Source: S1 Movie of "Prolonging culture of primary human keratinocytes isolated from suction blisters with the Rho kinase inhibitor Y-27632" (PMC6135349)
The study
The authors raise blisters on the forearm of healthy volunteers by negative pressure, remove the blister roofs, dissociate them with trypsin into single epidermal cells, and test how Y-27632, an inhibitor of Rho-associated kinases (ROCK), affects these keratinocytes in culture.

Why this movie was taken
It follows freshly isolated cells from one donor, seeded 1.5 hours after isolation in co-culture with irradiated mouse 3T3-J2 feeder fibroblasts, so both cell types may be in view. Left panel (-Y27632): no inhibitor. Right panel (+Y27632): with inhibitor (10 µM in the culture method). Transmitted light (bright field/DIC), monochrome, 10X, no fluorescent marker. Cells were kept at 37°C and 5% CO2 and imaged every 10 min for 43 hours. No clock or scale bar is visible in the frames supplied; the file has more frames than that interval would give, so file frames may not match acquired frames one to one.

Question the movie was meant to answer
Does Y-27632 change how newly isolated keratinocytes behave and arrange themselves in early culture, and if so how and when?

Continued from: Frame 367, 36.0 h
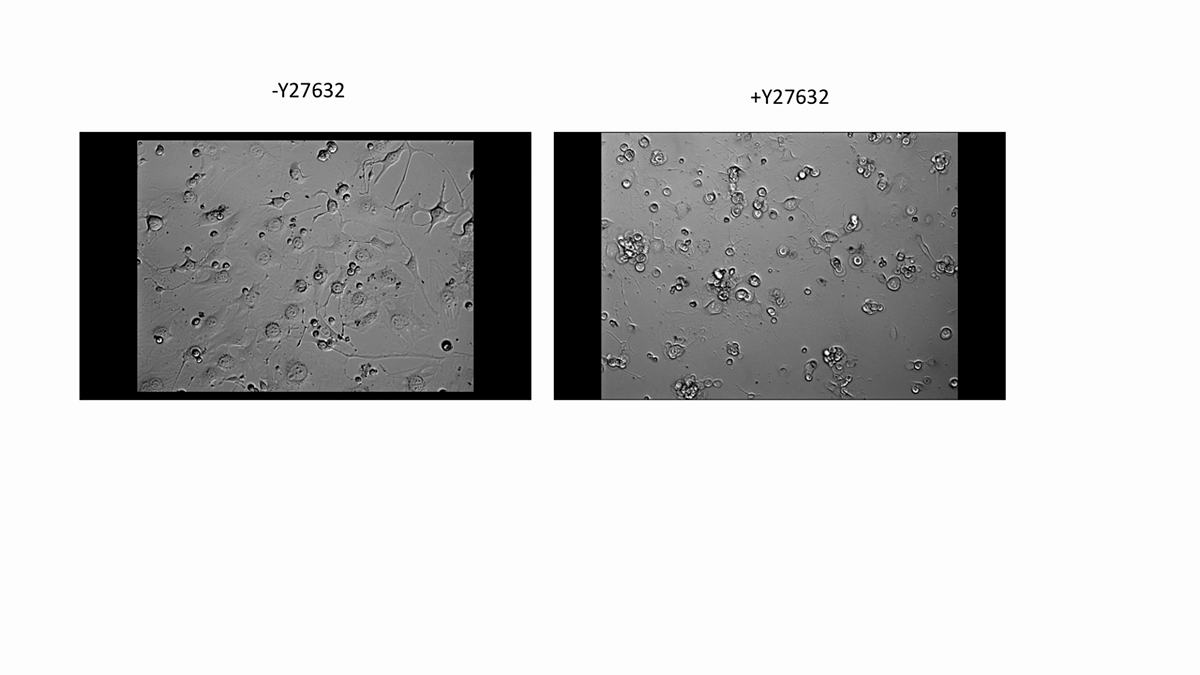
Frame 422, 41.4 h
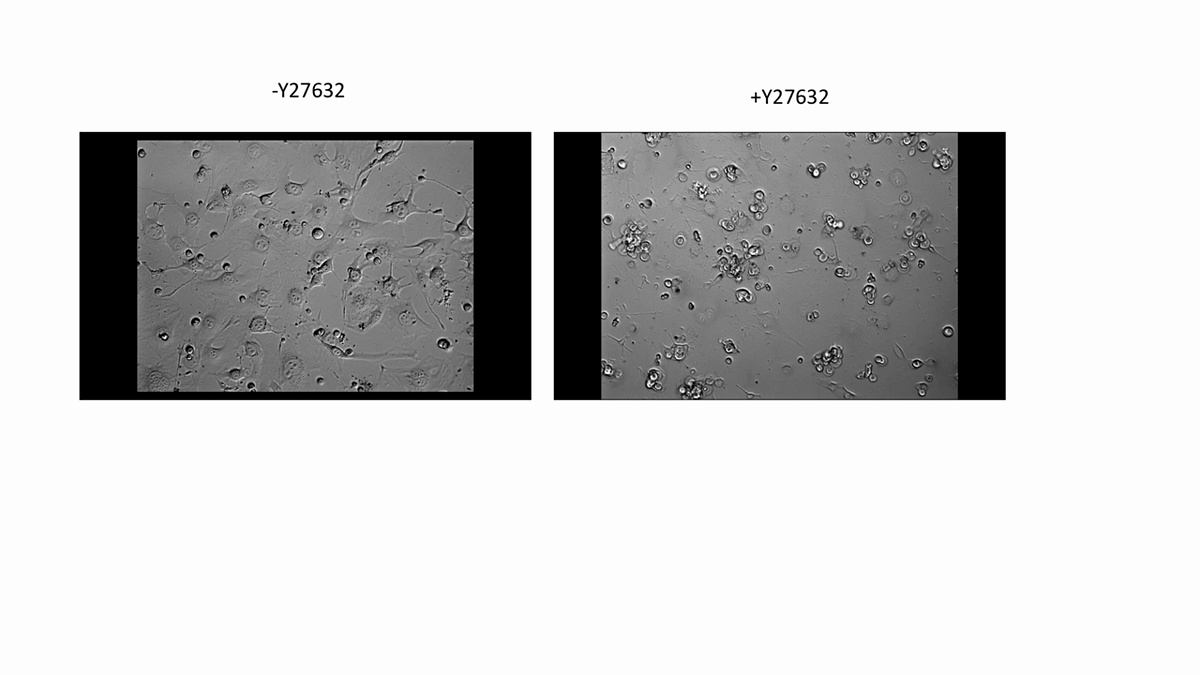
Without inhibitor, division of spread cells continues. One in the upper middle left rounds at about 37.2 h, blebs as it splits and gives two spreading daughters by 38.7 h; another in the middle rounds at about 39 h and becomes two cells by 40.2 h. Near the right edge a third rounds at about 40 h, then one part starts to respread while the other breaks into fragments. A failed division is the likeliest reading, and damaged, irradiated feeders would be prone to it, but cell identity is unlabelled. Round keratinocytes still sit singly or in short rows beside feeders.

With inhibitor, the keratinocyte groups persist as recognisable aggregates while exchanging and shifting cells. The left-of-centre knot takes in neighbours after about 38 h, and its footprint grows by roughly 40%, with a large rounded cell or pair at its lower margin. The left-edge rosette holds together, and from about 36.6 h it puts out a stalked, flared projection about two cell widths long. This swings from side to side, so it looks raised and loosely anchored rather than a flat lamella; its cell of origin is unclear. The lower and bottom-edge clusters endure, while the upper-middle column splits into smaller groups. Near there, a feeder-like cell rounds at about 40.6 h and collapses into a bubbling, granular mass, perhaps dying. Clear rims persist, but most bodies remain raised and no epithelial sheet has formed.

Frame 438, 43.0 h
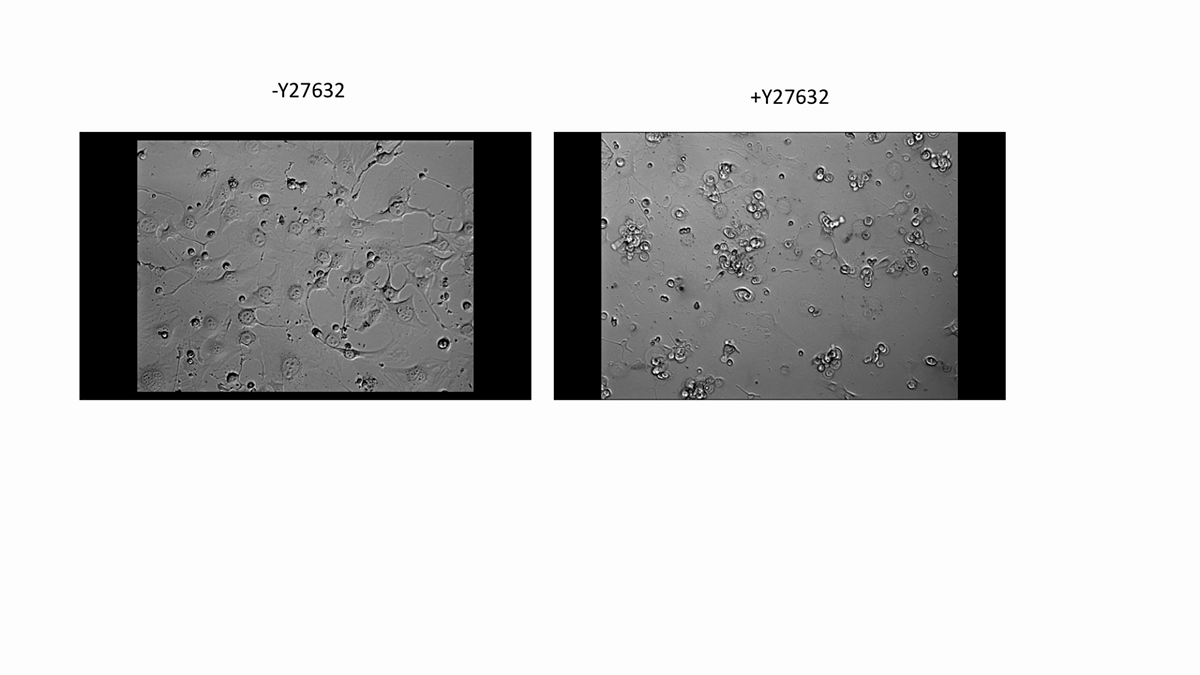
With inhibitor, keratinocyte groups are still linking up at the end of the movie. At the lower left, one group with a broad clear skirt moves up against its neighbour. Right of centre, a compact group and a tapered single cell come into contact with others to form a chain, while a long thin process, already present, joins it to the group above. Feeder processes probably supply some of this traction, while cadherin contacts probably keep cells together once they meet. In the upper middle, the collapsed granular cell draws out a thin process and moves against a cell above that has a broad spreading ring; this is contact with a damaged or recovering cell, not clear growth of a keratinocyte group. The left-edge rosette keeps its stalked projection and the left-of-centre knot endures. One small group near the lower middle becomes flask-shaped, perhaps early spreading or feeder pulling, but most bodies remain raised.

Without inhibitor, the row beside the lower-middle feeder thins to a few cells as that feeder's long process is drawn in, so grouping there seems to depend on feeder position. A nearby feeder that was already star-shaped stretches its arms. Beside the right edge, the surviving part of the fragmented cell spreads while the fragments stay behind as clumps.

Over 43 h, the inhibitor-treated culture shows larger, longer-lasting aggregates with thin spreading margins, but no epithelial sheet; unequal seeding still limits attribution to ROCK.

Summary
Newly isolated keratinocytes must rebuild attachments to the matrix and to each other, among feeder fibroblasts that supply support and traction. ROCK normally promotes actomyosin contraction, so its inhibition should lower cortical tension. With inhibitor, scattered or loosely grouped round cells had begun regrouping by 7.1 h and formed fewer, tighter knots by 11.8 h. Groups merged around 19.8 h and compacted by 25.2 h, then changed shape, exchanged cells and rounded up again without dispersing, and were still linking up at 43.0 h. Such persistence suggests adhesions, probably cadherin-based, that yield without breaking. From about 14.8 h, thin clear skirts, probably early lamellae, appeared around some groups and later around single cells. Without inhibitor, feeders crawled, elongated and retracted, while round keratinocytes stayed mostly single or in small groups. They also gathered around feeders, near 28 h and 35 h, but those groups soon loosened. From about 33 h some spread, feeder-like cells there divided. Most keratinocyte bodies stayed raised in both cultures, and no epithelial sheet formed. The held opening image makes early times approximate.

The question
Partly. With Y-27632, keratinocytes form larger, longer-lasting aggregates. The difference is visible by 11.8 h, grows by 19.8 h, and is clearest at 36.0 and 43.0 h, when multicellular rosettes contrast with mainly single cells and small groups without inhibitor. A partial count of isolated round cells falls by about two thirds by 19.8 h with inhibitor and one third without; loss or changed appearance could contribute. Aggregation comes before visible spreading at the margins. However, at 0.0 h the treated field already holds several times more round cells, some clustered, and fewer obviously spread feeders, so density or feeder state could explain much of the effect. In other feeder co-cultures, Y-27632 had no obvious effect on keratinocyte migration or colony formation (PMC4055106), but it prevented a 20% loss of plated keratinocytes over 24 h in another study (PMC10508688). Each condition has one field from one donor. The movie cannot show junctions, survival, or the effect's exact onset.

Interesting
1. Treated cells develop clear rims while their bodies stay raised, and one ring lasts at least 5 h from 25.2 h. Lowered contractility may free lamellae before the body flattens; blebs could explain short-lived skirts, and feeders could hide rims in the untreated field. Confidence in the rims is high, in their cause moderate. Test: image labelled actin and myosin without feeders at matched density, with and without blebbistatin.

2. Without inhibitor, at least four spread cells divide between 33 and 41 h, and another partly fragments after rounding. Feeders that escaped full arrest are likeliest, with spread keratinocytes the alternative. With inhibitor, no clear division is seen, but few spread cells are visible. Confidence in division is high, in identity low. Test: label feeders, stain human keratin, and image irradiated feeders alone with and without inhibitor.

3. Treated aggregates repeatedly change shape yet persist (25.2–43.0 h), and untreated cells gather around contracting feeders. Feeder pulling, or residual contractility through MRCK or MLCK, could drive this. The shape changes are fairly certain, the cause is not. Test: label E-cadherin and feeders, then remove feeders or lower calcium at matched seeding density.

